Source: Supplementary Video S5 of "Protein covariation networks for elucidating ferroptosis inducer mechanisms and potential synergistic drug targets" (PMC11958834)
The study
The authors study how AX-53802, a compound picked in a screen for inducers of ferroptosis (iron-dependent cell death with lipid peroxidation), acts on cultured human cells. They combine quantitative imaging of many immunostained proteins with follow-up experiments in living cells.

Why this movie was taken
Transferrin carries iron into cells through its receptor, and the authors wanted to follow its traffic under the drug. HEK293 cells were given fluorescent transferrin (transferrin-AF488, 10 µg/mL) and Hoechst for 30 min, then imaged in chase medium containing 1.6 µM AX-53802. A companion movie is the negative control. Four panels show the same field, left to right: Hoechst (blue, nuclei), transferrin-AF488 (green, labelled Tf488), SPY555-FastAct (orange, F-actin, labelled SPYactin; this dye was supplied in the chase medium) and transmitted light (grey, labelled TD). The printed clock runs from 00:00 to 01:06, read as hours:minutes; 20 frames, about 3.5 min apart if evenly spaced. Scale bars 20 µm.

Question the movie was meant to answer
What happens to the amount and location of labelled transferrin during the chase with AX-53802, and how do F-actin and cell shape behave over the same period?

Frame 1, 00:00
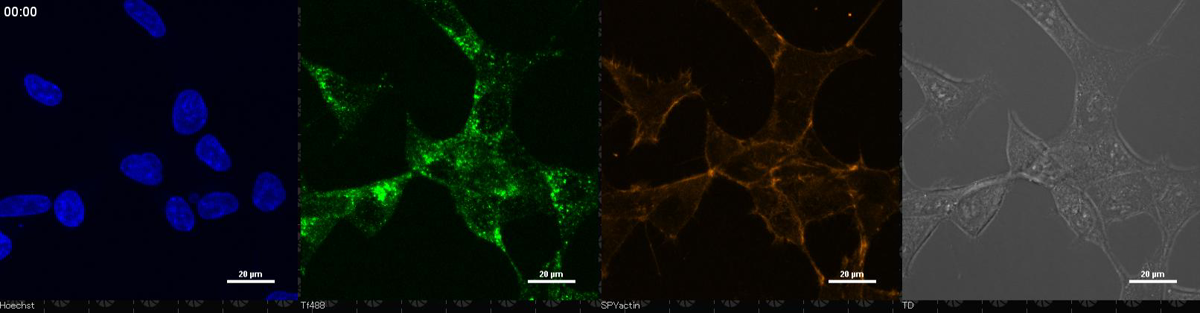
These HEK293 cells are running the transferrin cycle, their main route for importing iron. Iron-loaded transferrin binds its receptor at the surface and enters through clathrin-coated pits; in acidic endosomes the iron is released, reduced and exported to the cytosol. Iron-free transferrin stays on the receptor and recycles, directly or through a perinuclear compartment, detaching at neutral pH outside. In other cells a round trip takes roughly 10–20 minutes, so after a 30-minute pulse the chase should mostly report how fast transferrin leaves. The experiment asks whether AX-53802 alters that exit, which matters because cytosolic iron feeds the lipid peroxidation of ferroptosis.

At the start, the cells are well loaded: transferrin sits in many puncta through the cytoplasm, probably early and recycling endosomes, with denser clusters in some cells that fit pericentriolar recycling compartments. The nuclei exclude most of it and are in interphase. Most are smooth ovals, but the profile at the branching junction is already notched and a small micronucleus-like body lies beside another nucleus. F-actin lines the cortex and is richest at cell–cell contacts, junction corners and thin processes, with small spikes on free edges. The cells are flat and spread, most of them joined, without blebs or swelling, so no injury is visible yet. FastAct arrived with the chase medium, so later brightening could partly be dye uptake.

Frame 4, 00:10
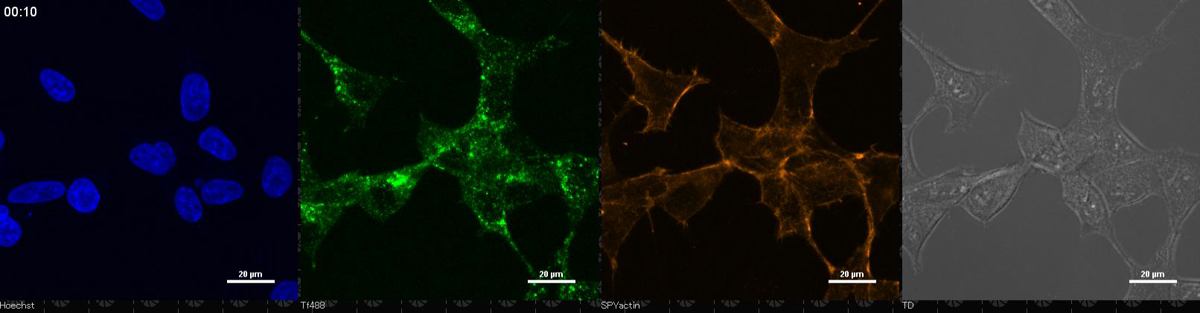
The cells still hold nearly all their transferrin after ten minutes of chase, while some begin to narrow. About 95% of the starting signal remains. The small loss shows mainly as dimming of the brighter puncta in the cells around the branching junction; the faint puncta are as numerous as before, and the isolated cell keeps about nine-tenths of its load. The dense juxtanuclear cluster also persists in a neighbour. Untreated cells in the companion control have lost little more by now (a few per cent), so this interval alone cannot say whether AX-53802 delays recycling.

The isolated cell draws in its spread area by roughly a fifth, and the column-like cell above the junction narrows enough to squeeze its nucleus from about 16 to 14 µm wide. Actomyosin tension pulling in the margins would do this, as would ordinary motility.

F-actin staining rises about 1.3-fold, along cortices and contacts and sharply on the concave edge of the isolated cell. The control brightens by the same factor, so FastAct uptake can explain the rise. The cell below the junction and the elongated cell raise small actin ruffles, so edges are already active. No cell blebs or swells.

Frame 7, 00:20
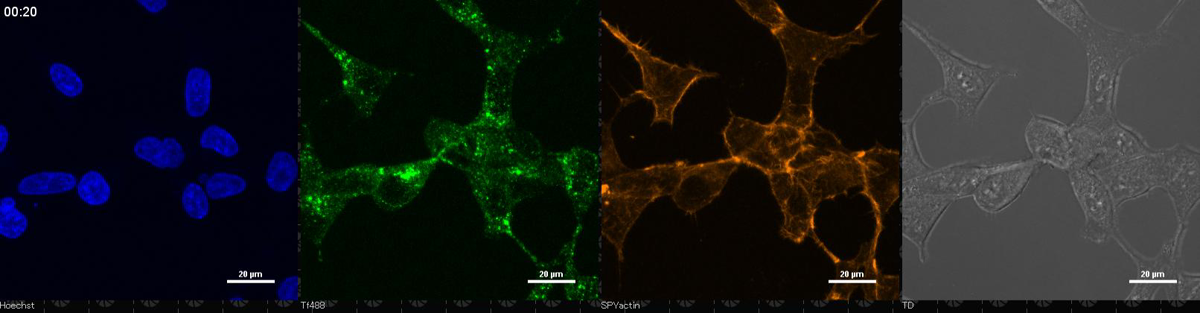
The cells are contracting and pulling in their margins while transferrin export remains slow. The cell at the branching junction makes the clearest move: it withdraws its pointed corner and becomes a rounder, thicker-looking body by 00:17, still joined to its neighbours and leaving a thin spike where the corner was. The cluster-bearing cell loses its pointed lower corner at the same time. The isolated cell and the column-like cell keep narrowing. Actomyosin tension winning over adhesion would explain this, although motility could too. The control field keeps its cells flat over the same period, which favours a drug effect, though it is a different and denser field.

The cells keep about 92–97% of their starting transferrin, against about 80% in the control, so exit is already lagging. Brighter puncta dim a little more while faint ones stay numerous, and the dense juxtanuclear cluster remains. A faint transferrin rim now outlines the rounded cell and the cluster-bearing cell, perhaps surface or subcortical transferrin seen edge-on as they thicken.

The column cell's nucleus lengthens and narrows to about 12 µm wide, so its cell's narrowing reshapes it; no nucleus condenses. One small rounded protrusion lifts from the elongated cell's upper edge at 00:13. No cell balloons, so this is shape change rather than visible death.

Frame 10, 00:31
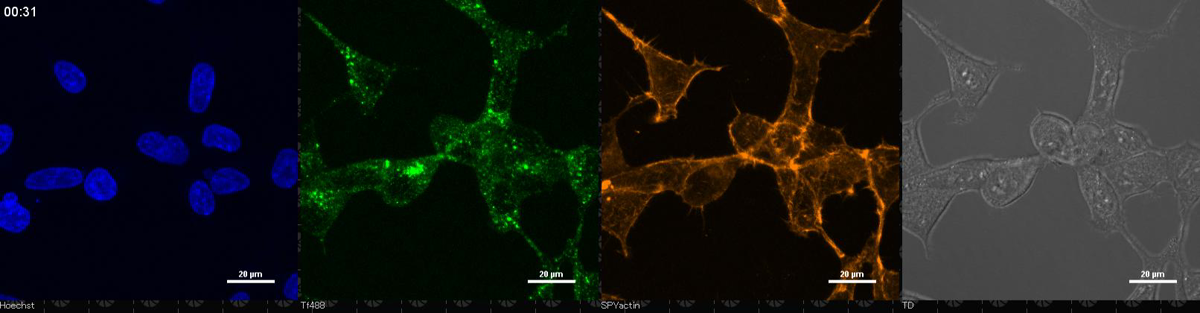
The cells keep tightening and thickening at the branching junction while transferrin export continues slowly. The cell that pulled in its corner rounds further and gains a sharp, thick edge in transmitted light, and a second rounded profile beside it becomes distinct. F-actin now rings both more clearly. The cluster-bearing cell also bulges, with a thin actin process below it that could be a retraction fibre. The isolated cell narrows further but is also pushing outward: its lower foot raises an actin ruffle from 00:27 to 00:31, so contraction and protrusion run together in one cell. On the cell bordering the enclosed gap, a compact F-actin focus forms on the free margin.

About 86–92% of the transferrin signal remains, against roughly 70% in the control. Brighter puncta continue to dim, faint ones stay numerous, and the juxtanuclear cluster becomes smaller and more compact. Transferrin held this long while untreated cells release it fits slowed recycling under AX-53802; bleaching would push the other way.

No nucleus condenses. The notched profile at the junction lengthens and one lobe dims separately, so it is probably two overlapping nuclei moving apart. No ballooning or lysis is visible.

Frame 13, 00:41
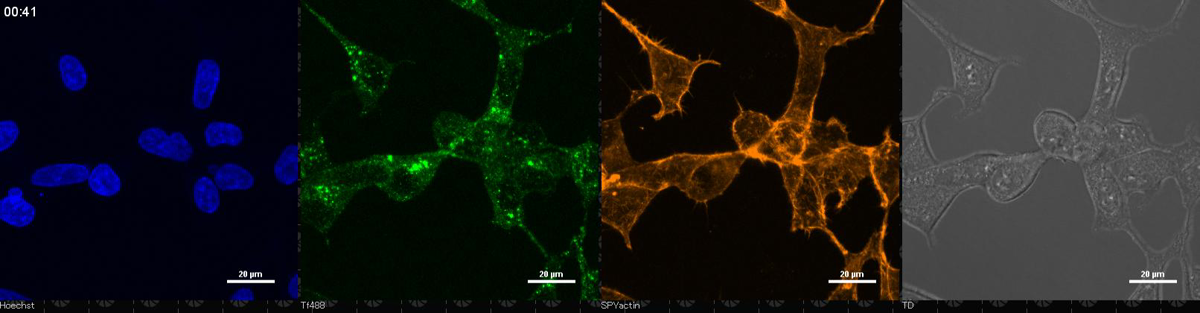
The cells are now remodelling their edges in both directions, with local actin protrusion alongside contraction. Beside the junction, the cell bordering the enclosed gap turns its compact F-actin focus into a ruffle by 00:34, then a pointed projection by 00:38 that ends as a short, curved finger. Its upper neighbour also raises an actin-rich edge. Such turnover, probably Arp2/3-driven, needs ATP and working signalling at the membrane, so these cells are still active. Margins elsewhere keep coming in: the isolated cell's spread area falls a further tenth, while the rounded cell smooths its outline but otherwise holds its shape.

Transferrin changes little in this interval, with about 84–90% of the starting signal still present. Untreated control cells have dropped to roughly 55–60% by now, so AX-53802-treated cells are clearly retaining cargo. The retention is not confined to one compartment: bright puncta, faint puncta, diffuse cytoplasmic signal and the juxtanuclear cluster all remain, as a general slowing of return to the surface would produce.

The paired nuclear lobes at the junction look more distinct, favouring two overlapping nuclei. I see no condensation, ballooning or lysis.

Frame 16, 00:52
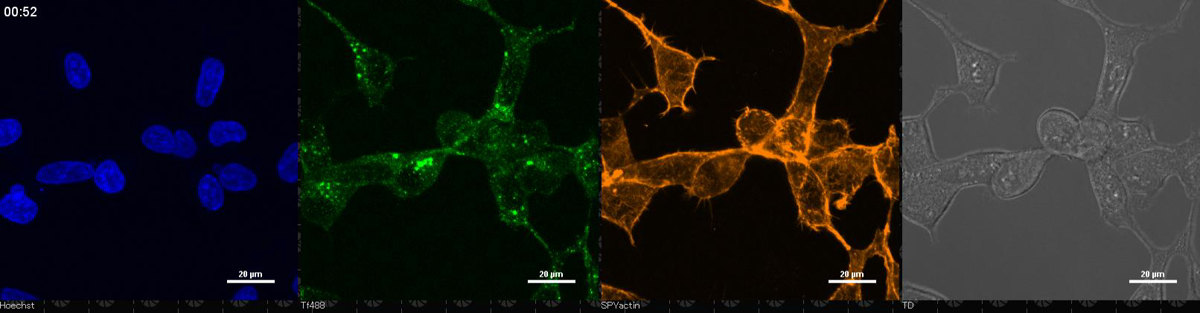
The cells keep their cortical actin turning over, but a protrusion that was extending now folds back. The curved finger beside the enclosed gap curls into a small loop by 00:45, then thickens into a dense F-actin knob by 00:48 that persists to 00:52. A ruffle that fails to gain adhesion and collapses on itself would look like this; a macropinocytic cup is possible, but I see no vesicle entering. The neighbour across the gap pushes up a stalked actin knob by 00:45, which narrows by 00:52 with a small actin ring at its base. The rounded cell pulls in its long spike while its cortex and the junction bundles strengthen, so protrusion and tension continue side by side.

Transferrin resumes its slow fall, from about 84–90% to 78–86% of the starting signal, as several cells, including the cluster-bearing one, lose some. Export is therefore slowed rather than stopped, though bleaching may account for part of the decline. The control is near half by now.

Nuclei stay uncondensed. The stalked knobs are actin-filled, unlike the swollen, clear blebs typical of ferroptotic lysis.

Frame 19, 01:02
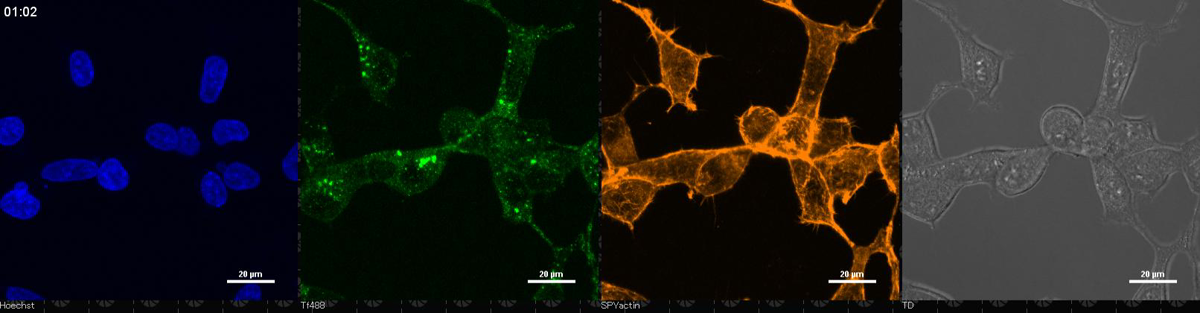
The cells are still making and dismantling small actin protrusions, an hour into AX-53802. The knob beside the enclosed gap shrinks toward the margin by 00:59 and remains as a short, dense stub at 01:02, so the cell is probably drawing a failed ruffle back slowly. An F-actin knob forms on the lower margin where the cluster-bearing cell meets its elongated neighbour by 00:55, and shrinks to a small remnant by 01:02. The isolated cell builds a dense actin tuft at one corner of its foot by 00:55. Some structures turn over in minutes, whereas the protrusion by the gap has lasted about half an hour while changing form; both imply continuing polymerisation and disassembly.

The rounded cell holds its shape, with short actin spikes and surface folds, probably membrane stored as microvilli when its spread area shrank. Its nucleus remains uncondensed, arguing against mitotic rounding.

Transferrin keeps falling slowly, to about 73–82% of the starting signal, while the control is near half. The juxtanuclear cluster has compacted into a few bright clumps, and the isolated cell now shows fewer, well-separated large puncta, fitting endosomes that have merged or a slow pool left after others emptied. No ballooning or lysis is visible, so any ferroptotic rupture lies beyond this point.

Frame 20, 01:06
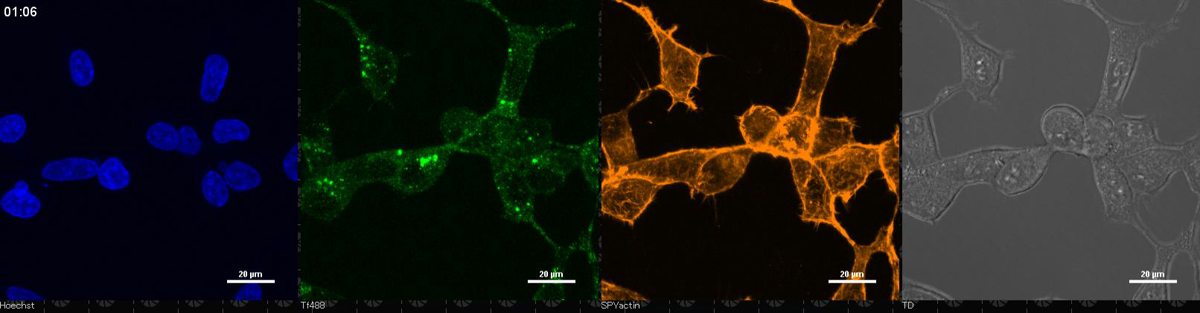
The cells end the hour with their actin edges still turning over and most of their transferrin still inside. On the cell beside the enclosed gap, the dense F-actin stub shortens into a broader wedge with a faint fringe at its tip, probably a thin ruffle still being remodelled. The rounded cell holds its outline, and the thick junctional bundles persist, so cortical tension and adhesion may be balanced.

Transferrin shows little change since 01:02. About three-quarters of the starting signal remains (72–80%), against about half in untreated cells of the control, so the drug-treated cells have released it at roughly half the pace. Loss has been spread across the hour and across compartments: bright puncta have dimmed, faint ones are as numerous as before, and the juxtanuclear cluster has lost about a third of its signal while compacting. That points to slowed return to the surface from several endosomal stations rather than one trapped pool. Tf488 reports the protein's location, not released iron, so iron delivery remains unknown.

Nuclei stay uncondensed and no cell swells or lyses, so these cells show altered shape but no visible ferroptotic death by 01:06.

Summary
HEK293 cells import iron by endocytosing transferrin on its receptor, releasing the iron in acidic endosomes and recycling the iron-free protein. Under AX-53802 these cells give up their labelled transferrin slowly: about 95% of the starting signal remains at 00:10, 84–90% at 00:41 and 72–80% at 01:06. Loss is spread through the hour and across compartments. Bright puncta dim, faint ones stay as numerous, and one cell's juxtanuclear cluster loses about a third of its signal as it compacts into a few clumps.

Meanwhile the cells contract. The junction cell withdraws its pointed corner by 00:17–00:20 and stays rounded, the cluster-bearing cell bulges, the isolated cell's spread area falls from roughly 800 to 480 µm², and the column cell narrows its nucleus from about 16 to 11 µm wide. Small actin protrusions form and shrink throughout. No nucleus condenses, and no cell balloons or lyses.

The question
Transferrin falls by about a quarter over the chase with AX-53802, against about half in the companion control, where the gap is already clear at 00:20 (92–97% against about 80%). This agrees with the authors' description of delayed recycling. Bleaching cannot produce the retention if both movies were exposed alike, but it may contribute to either decline. I see no wholesale relocation, only faint rims on thickened cells and compaction into fewer large puncta. Each condition is one field, at different density, and the control's description mentions the drug in one line, which I take as a slip because its title and result call it the untreated control.

F-actin staining rises about fourfold here and 2.6-fold in the control, so FastAct uptake explains much of it; the excess gathers in cortices and junction bundles and fits contraction and thickening. Control cells stay flat and spread, so narrowing and rounding are probably drug responses. Ruffles at free edges occur in both and are not evidence of drug action.

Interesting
First, retention is general rather than confined to one trapped pool: fine, larger and diffuse signals fall almost in parallel. I am fairly confident of this for this field, less so of the cause. Slower sorting from early endosomes, slower recycling carriers or failed surface release could each do it. Rab4, Rab11 and LAMP1 markers, a surface acid wash and measured efflux into the medium would separate them.

Second, shape change begins within 10–20 minutes, alongside the transferrin delay and well before death: in the authors' longer movie, rounding is described from 1 h and death from 3 h. Whether contraction slows recycling, the reverse, or both follow an earlier membrane change is unknown. A ROCK inhibitor and ferrostatin-1, with transferrin efflux measured alongside, would test the order.

Third, one actin protrusion beside the enclosed gap changes from focus to ruffle, finger, loop, knob and stub over about 35 minutes (00:31–01:06), while others last only minutes. A failed ruffle seems likelier than a macropinocytic cup, since no vesicle enters. Faster three-dimensional imaging with fluorescent dextran and Arp2/3 inhibition would decide.

